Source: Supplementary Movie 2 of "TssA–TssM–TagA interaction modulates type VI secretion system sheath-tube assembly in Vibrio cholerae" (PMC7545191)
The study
The authors use fluorescence microscopy of Vibrio cholerae to study how the type VI secretion system (T6SS), a needle-like machine, builds its sheath-tube. They delete or overexpress individual components and compare normal contractile sheaths with a non-contractile version.

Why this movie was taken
It tests complementation of a deletion of tssM, which encodes an inner-membrane protein of the T6SS membrane complex. Cells carry the contractile sheath protein VipA fused to sfGFP, shown in grayscale. Left panel, labelled ΔtssM: deletion strain (in the matching figure, it carries the tssM plasmid without arabinose; the movie label does not say). Right panel, labelled ΔtssM/ptssM: the deletion strain with plasmid-borne tssM, presumably induced with 0.1% L-arabinose. Live cells on agarose pads, widefield, 10 s per frame. The methods give 5 min for contractile strains, but this file has 19 frames; no clock is printed. Scale bar probably 5 µm, as in the figures.

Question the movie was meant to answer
What does the VipA-sfGFP signal look like over time in cells without tssM and in cells given tssM on a plasmid, and do the two differ?

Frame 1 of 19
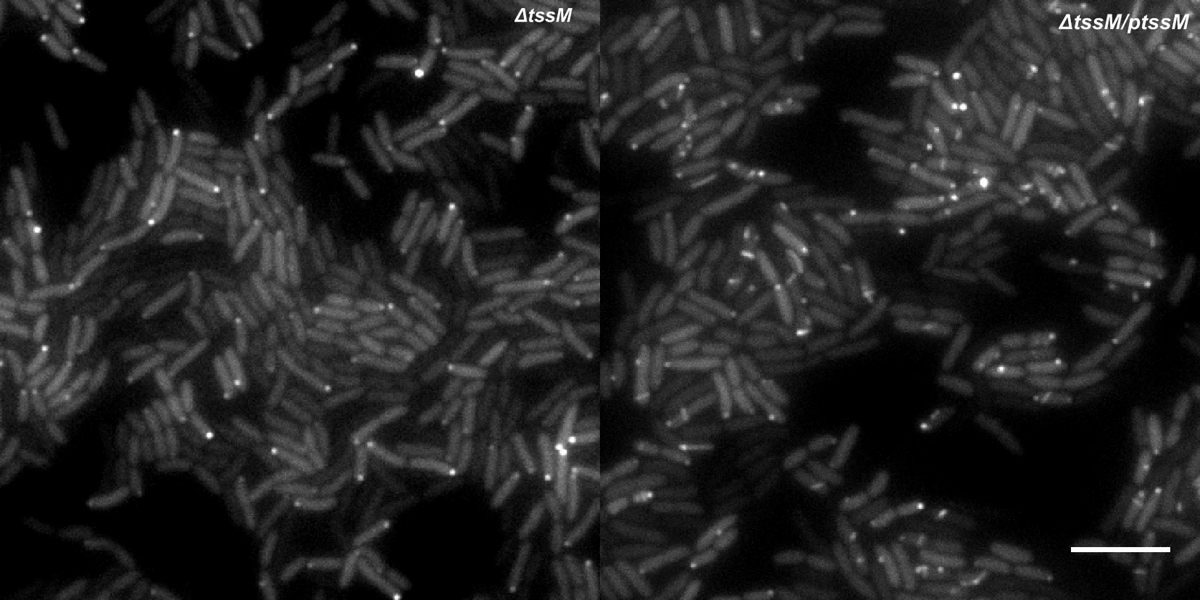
These Vibrio cholerae cells carry a T6SS, a contractile nanomachine. In earlier work, TssJ, TssL and TssM form a complex spanning the envelope; a baseplate docks on it, and from there an Hcp tube and its VipA/VipB sheath grow together into the cytoplasm, often across to the opposite side. The sheath contracts within milliseconds, driving the tube out of the cell, and the ATPase ClpV then unfolds it so that its subunits can be reused. Because VipA carries sfGFP, free subunits give a diffuse cytoplasmic glow and polymerized sheath should appear as a bright rod, or as a spot when short or seen end-on. The experiment asks whether sheaths still assemble and cycle without TssM, and whether plasmid-borne tssM restores this.

At the outset, the ΔtssM cells hold most of their VipA as a diffuse pool, so the protein is made, but many also have one compact focus, usually at a pole. These are probably inactive VipA aggregates or sheath-like clumps, though one frame cannot exclude short sheaths. The complemented cells have a similar pool, but some also contain short bars, several lying across the cell, as expected for sheaths. Other complemented cells show only spots or no structure. Whether the bars extend, contract and disappear while the polar foci persist is the test to come.

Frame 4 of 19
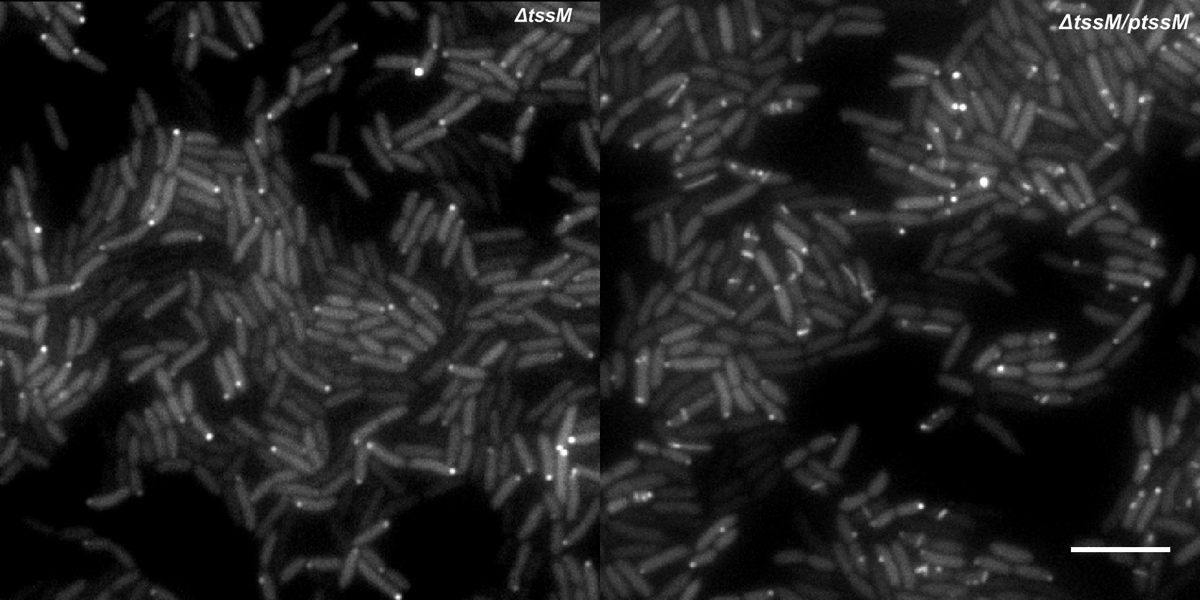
Cells given tssM are already building and firing sheaths, while cells without it show neither. At the right edge of the central cluster, a short bar of VipA about 0.6 µm long lengthens to about 1.3 µm in 30 s. One end stays put and the other advances at roughly 20 nm/s, close to the 23 nm/s reported for V. cholerae (PMC6745524), as expected if VipA/VipB subunits add from the cytoplasmic pool. In the small group right of that cluster, a compact focus grows lengthwise from about 0.7 to 1.4 µm.

Other sheaths fire. In the stack of cells at the far right, a bar lying across its cell becomes about a third shorter and clearly brighter between frames 2 and 3. A slanted bar near the pole of a lower-left cell does the same in that interval. Contraction explains both, although tilting could look similar in a single cell. Other rods and spots barely change, so cells are not synchronized.

The ΔtssM foci stay compact, nearly all at the same poles, without extending, which favours inert clumps over cycling sheaths. Plasmid-borne TssM has therefore probably restored the membrane platform from which sheaths start.

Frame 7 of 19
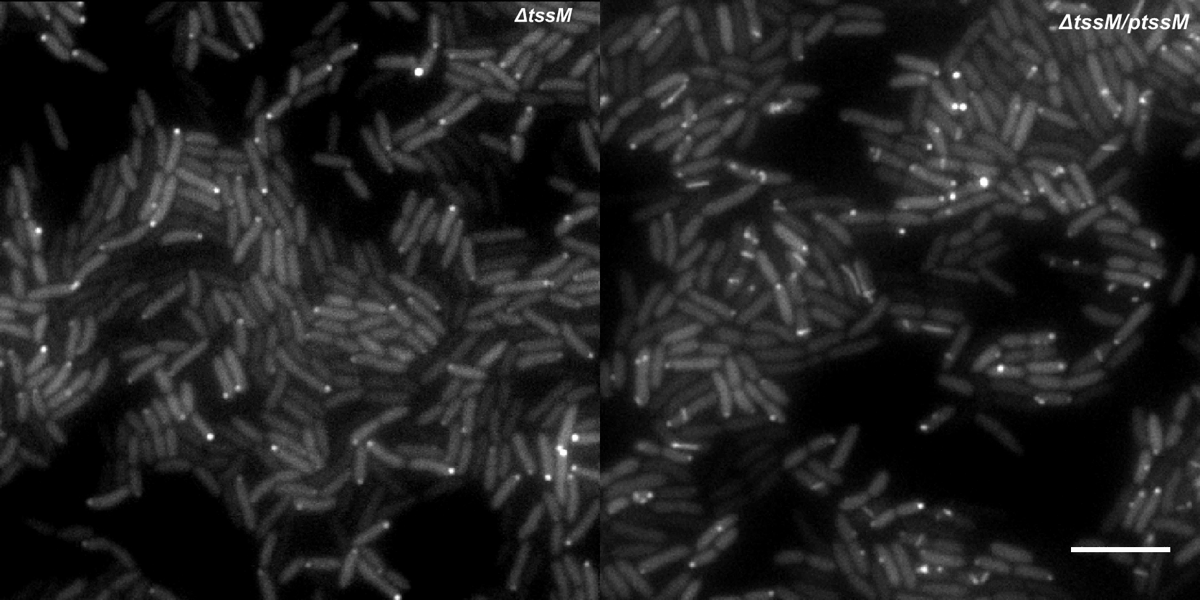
Complemented cells now fire repeatedly while others keep assembling. In a cell just above and left of the central cluster, a thin sheath of about 1.7 µm barely changes for three frames, then within one 10 s interval shortens to about 1.1 µm, brightens and turns. That fits contraction, which packs the same VipA into less length and can free one end of the sheath; the stroke itself, which takes milliseconds, falls between frames. In a dim cell below and left of the cluster, a sheath of about 2 µm likewise becomes markedly shorter and brighter between frames 6 and 7. In the central cluster a bowed sheath snaps into a shorter, straight bar between frames 5 and 6, while a separate small spot beside it was already there; losing the bow and a quarter or more of the length in one step again fits contraction.

Other cells are still building: the paired rods at that cluster's right edge lengthen, and new small foci appear in previously diffuse cells, possibly nascent sheaths. The lengthwise rod right of the cluster, by contrast, has stopped at about 1.5 µm. The bar that fired earlier in the lower-left cell has begun to shrink and dim, a first hint of disassembly by ClpV.

The ΔtssM foci again neither extend nor shorten, strengthening the case that they are inert clumps, and that sheath assembly and firing here depend on TssM.

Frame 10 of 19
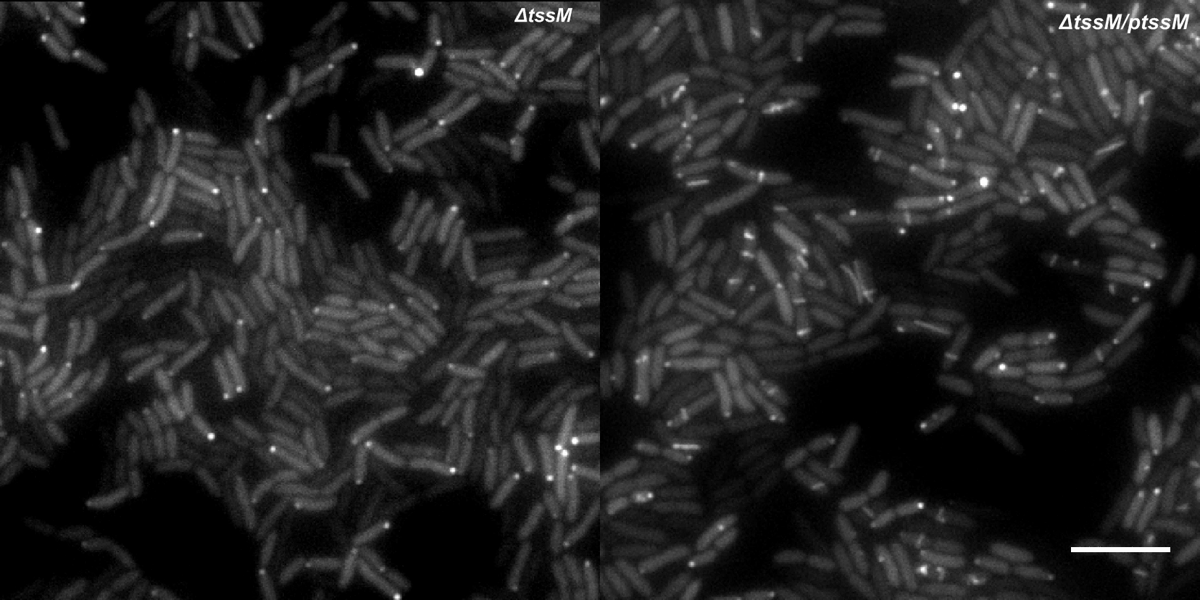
Complemented cells keep running assembly, firing and recycling side by side. In the upper-left group, a thin, extended sheath becomes a much shorter, brighter bar between frames 7 and 8 and stays that way, the clearest contraction in this interval. Other cells are building: in the central cluster, a band of VipA appears across a previously diffuse part of a cell by frame 9, and a cell in the chain to its upper right gains one too. Just right of the cluster, a small spot broadens into a crosswise bar about 0.7 µm long by frame 8, supporting the earlier idea that some foci are nascent sheaths.

A crosswise sheath at the upper right, which had not lengthened for 50 s, now turns toward its cell's long axis and doubles in length by frame 10 as its total VipA signal rises. The stalled lengthwise rod beside the cluster also resumes growth between frames 9 and 10. Crosswise sheaths probably stop at the far side of the envelope, and turning lengthwise may give them room to go on.

In the same cell as that rod, a small crosswise bar becomes compact and much brighter between frames 7 and 8, probably by firing, then shifts toward the pole. In the far-right stack, the sheath that contracted earlier shrinks to a spot, as expected for ClpV recycling. The ΔtssM foci stay compact, with no rods forming despite a plentiful VipA pool, so sheath subunits alone are not what is missing.

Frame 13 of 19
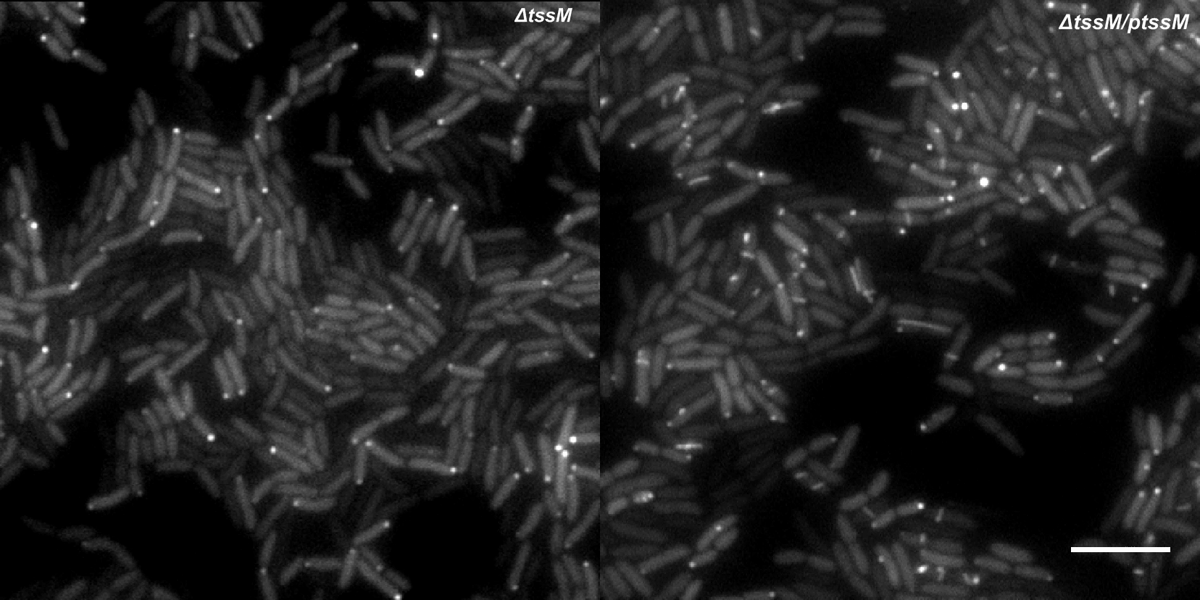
Complemented cells now show extension, firing and complete recycling. Beside the central cluster, the lengthwise sheath grows from about 1.9 to 2.7 µm, adding nearly 0.4 µm per 10 s until frame 12, then almost nothing by frame 13. That pace matches the 38 nm/s measured in V. cholerae, where VipA/VipB subunits join at the end away from the baseplate (PMC5511345). One end stays put while the other advances toward its pole; growth probably stops because the tip nears that pole. In the first 30 s, however, it was the opposite end that advanced, so which end is anchored remains unsettled.

Two long sheaths fire between frames 11 and 12: one at the upper right shortens by about a third and brightens, and one of the paired rods at the cluster's edge collapses into a thicker bar. A previously diffuse cell in the faint group gains a bright spot, possibly a nascent sheath.

In the far-right stack, the sheath that fired early on fades away by frame 13, about 100 s after contraction, while its cell's diffuse VipA stays clear; this fits ClpV returning subunits to the pool rather than loss of focus. The bar in the central cluster that had contracted from a bowed sheath breaks into two spots at frame 12.

The ΔtssM foci still do not lengthen. One polar focus brightens abruptly between frames 10 and 11 but stays round, perhaps by moving into focus.

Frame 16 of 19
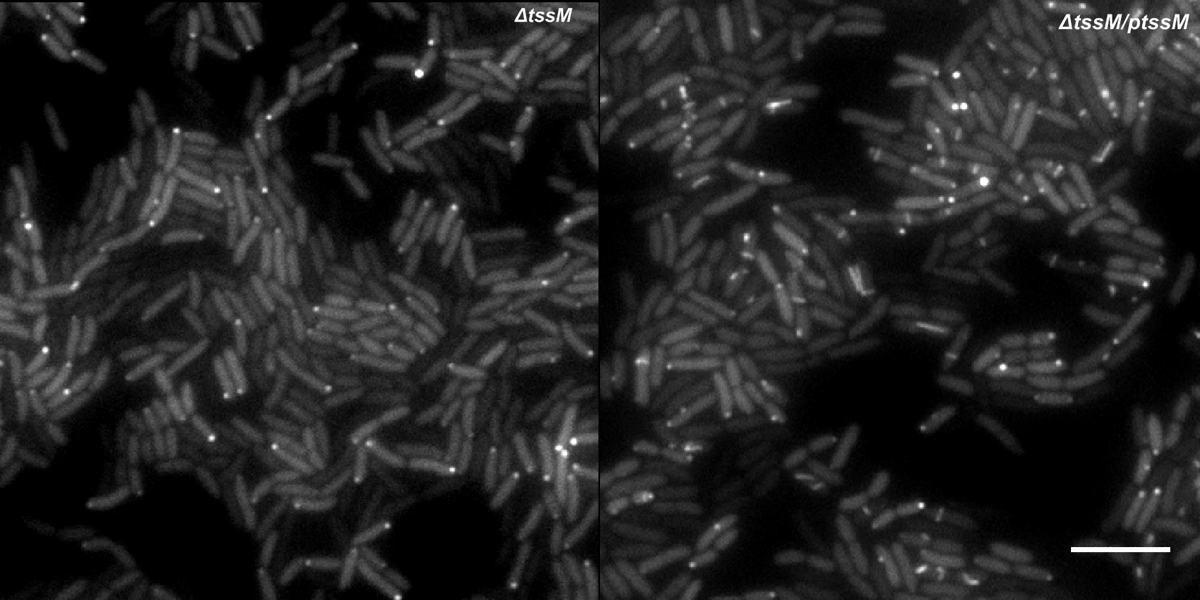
The lengthwise sheath that had been growing beside the central cluster has now fired. Its extension had almost stopped by frame 13. Between frames 13 and 14 it drops from about 2.7 to 1.6 µm, roughly 60% of its length, and brightens, with one end retreating far from the cell pole; the bar then persists through frame 16. One cell has thus shown slow, tens-of-seconds extension, a brief pause and abrupt contraction, which argues against simple disassembly from the tip, since that should be gradual. In other work V. cholerae sheaths contract to about half their length (PMC5511345).

At the cluster's edge, the remaining long sheath of the pair shortens and brightens between frames 15 and 16, beside its already contracted partner. The two fired about 40 s apart, so neighbouring sheaths need not be synchronized.

Older contracted sheaths are being recycled to the end. The small fired sheath in the same cell as the lengthwise one is gone by frame 14. In the central cluster, the two spots left from the bowed sheath fade until only diffuse VipA is obvious by frame 16. In the dim cell below and left of the cluster, the contracted sheath shrinks toward a spot. All this fits ClpV extraction. A short crosswise bar meanwhile appears in the upper-left group, probably new assembly.

The ΔtssM foci stay compact, with no such cycle.

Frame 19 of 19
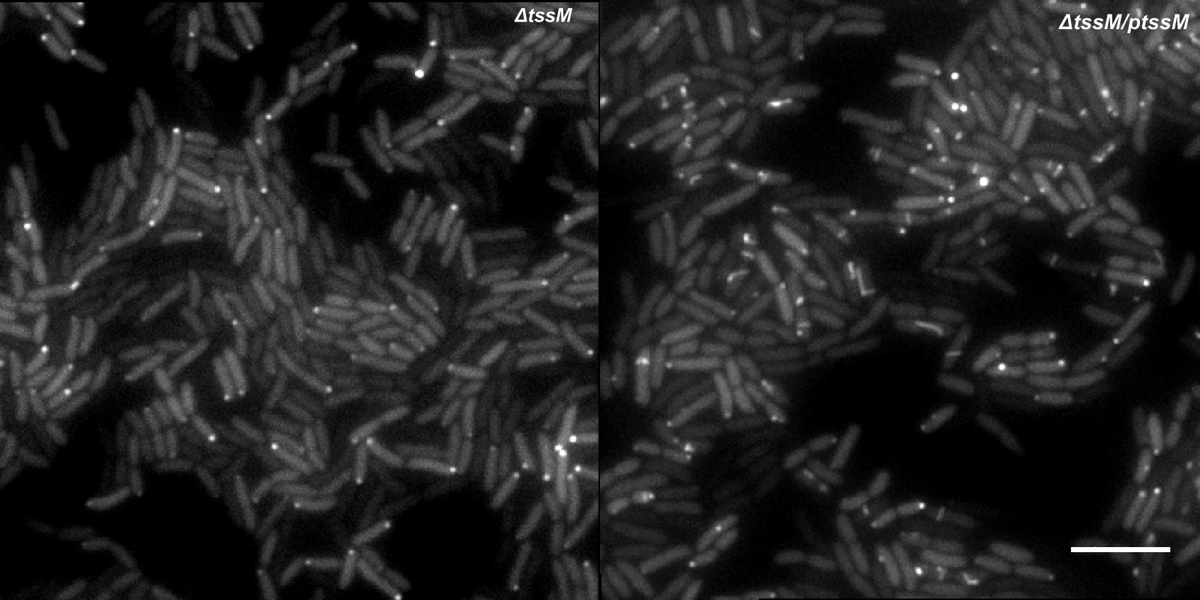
Complemented cells close the movie with sheaths at every stage of the cycle. Recycling continues: the contracted sheath above and left of the central cluster folds into a hook and shortens from about 1.0 to 0.7 µm, and the one in the dim cell below and left of the cluster is reduced to a spot. The upper-right sheath that fired between frames 11 and 12 bends and becomes patchy by frame 19, probably as ClpV starts extracting subunits. The contracted lengthwise sheath bows but keeps its length and almost all its brightness, so its disassembly has hardly begun 50 s after firing. The two contracted sheaths at the cluster's edge pull apart, probably because firing freed them from their anchors, as reported before disassembly in other work (PMC5797969).

Assembly continues meanwhile. In the far-right stack, a spot extends into a curved rod along a cell's end, and at the left of the central cluster a bent rod grows out from an older spot to about 1.1 µm. A new crosswise band appears in the central cluster; just above it, an older crosswise bar becomes compact and brighter, probably by firing.

The ΔtssM foci have stayed compact for all 180 s: some shift slightly or change in brightness, but none forms a rod. Plasmid-borne TssM thus restores sheath assembly, contraction and probably recycling; whether it restores effector delivery is not tested here.

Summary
In this system the envelope complex containing TssM supports a baseplate, from which VipA/VipB sheath grows around the Hcp tube, contracts and is recycled by ClpV (known from earlier work). Complemented cells showed this sheath cycle, unsynchronized. Short bars of VipA lengthened by about 20–40 nm/s, as in published V. cholerae data (23–38 nm/s; PMC6745524, PMC5511345). Sheaths became shorter and brighter within single 10 s intervals, from 10–20 s (far-right stack, lower left) through 50–70 s (above and left of the central cluster, upper-left group), 100–110 s (upper right) and 120–130 s (lengthwise sheath). That last sheath grew to about 1.5 µm by 30 s, stalled, extended to about 2.7 µm between 80 and 110 s, paused, and contracted to about 60% of its length; it had bowed but hardly faded by 180 s. Other contracted sheaths were followed to disappearance: the far-right one was gone about 100 s after firing, and others at the lower left and in the central cluster also vanished. New sheaths were still forming at the end. ΔtssM cells kept diffuse VipA and compact, mostly polar foci throughout, with no visible extension or contraction.

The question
Yes, the strains differ. Without TssM, VipA stays diffuse or in compact foci that neither lengthen nor contract over 180 s (compare frames 1, 10 and 19). With plasmid-borne tssM, some cells build rods (frames 1–4 and 9–13) that fire (2–3, 6–7, 7–8, 11–12, 13–14 and 15–16) and are taken apart (far right, frames 3–13; central cluster, 6–16). The movie answers this clearly for assembly and contraction. Disassembly is also visible, because contracted sheaths shrink and vanish while their cells' diffuse VipA stays clear, although ClpV itself is not labelled. It covers one field per strain for three minutes, so very rare or brief sheaths in ΔtssM cells are not excluded. It does not show the membrane complex itself or effector delivery, and the plasmid and arabinose status of the ΔtssM cells is not stated on the movie.

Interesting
First, VipA foci sit mostly at poles in ΔtssM cells and persist. They could be aggregates held outside the nucleoid, or sheath assembled without an anchor. Most move only about 0.1 µm in 180 s; a few shift by up to about 0.5 µm or change in brightness, which focus could explain. I am confident they do not cycle as rods, but not what they are. Similar polar foci in the paper's ΔtssA movie suggest they are not specific to losing TssM. Photobleaching recovery, co-labelled ClpV and electron cryotomography could distinguish these.

Second, two sheaths stalled for about 50 s and then grew on: the lengthwise one (about 30–80 s) and the upper-right one, which began across its cell (0–50 s) and turned toward the long axis. Contact with the envelope might halt growth until the sheath turns. In the lengthwise sheath, opposite ends advanced before and after the stall, which is not obvious if growth occurs only at the end away from a fixed baseplate; the anchor may slide, or two sheaths may overlap. In published work growth speed was constant over time (PMC5511345). With two sheaths, confidence is low. Faster three-dimensional imaging with a baseplate or membrane marker could test it.

Third, many complemented cells showed no structure while neighbours cycled, and two adjacent sheaths fired about 40 s apart. The variation is clear; unequal TssM levels could explain it, but so could sheaths lying out of focus. Fluorescent TssM, an arabinose titration and longer three-dimensional movies could relate TssM level to sheath number and test whether neighbouring firing is independent.

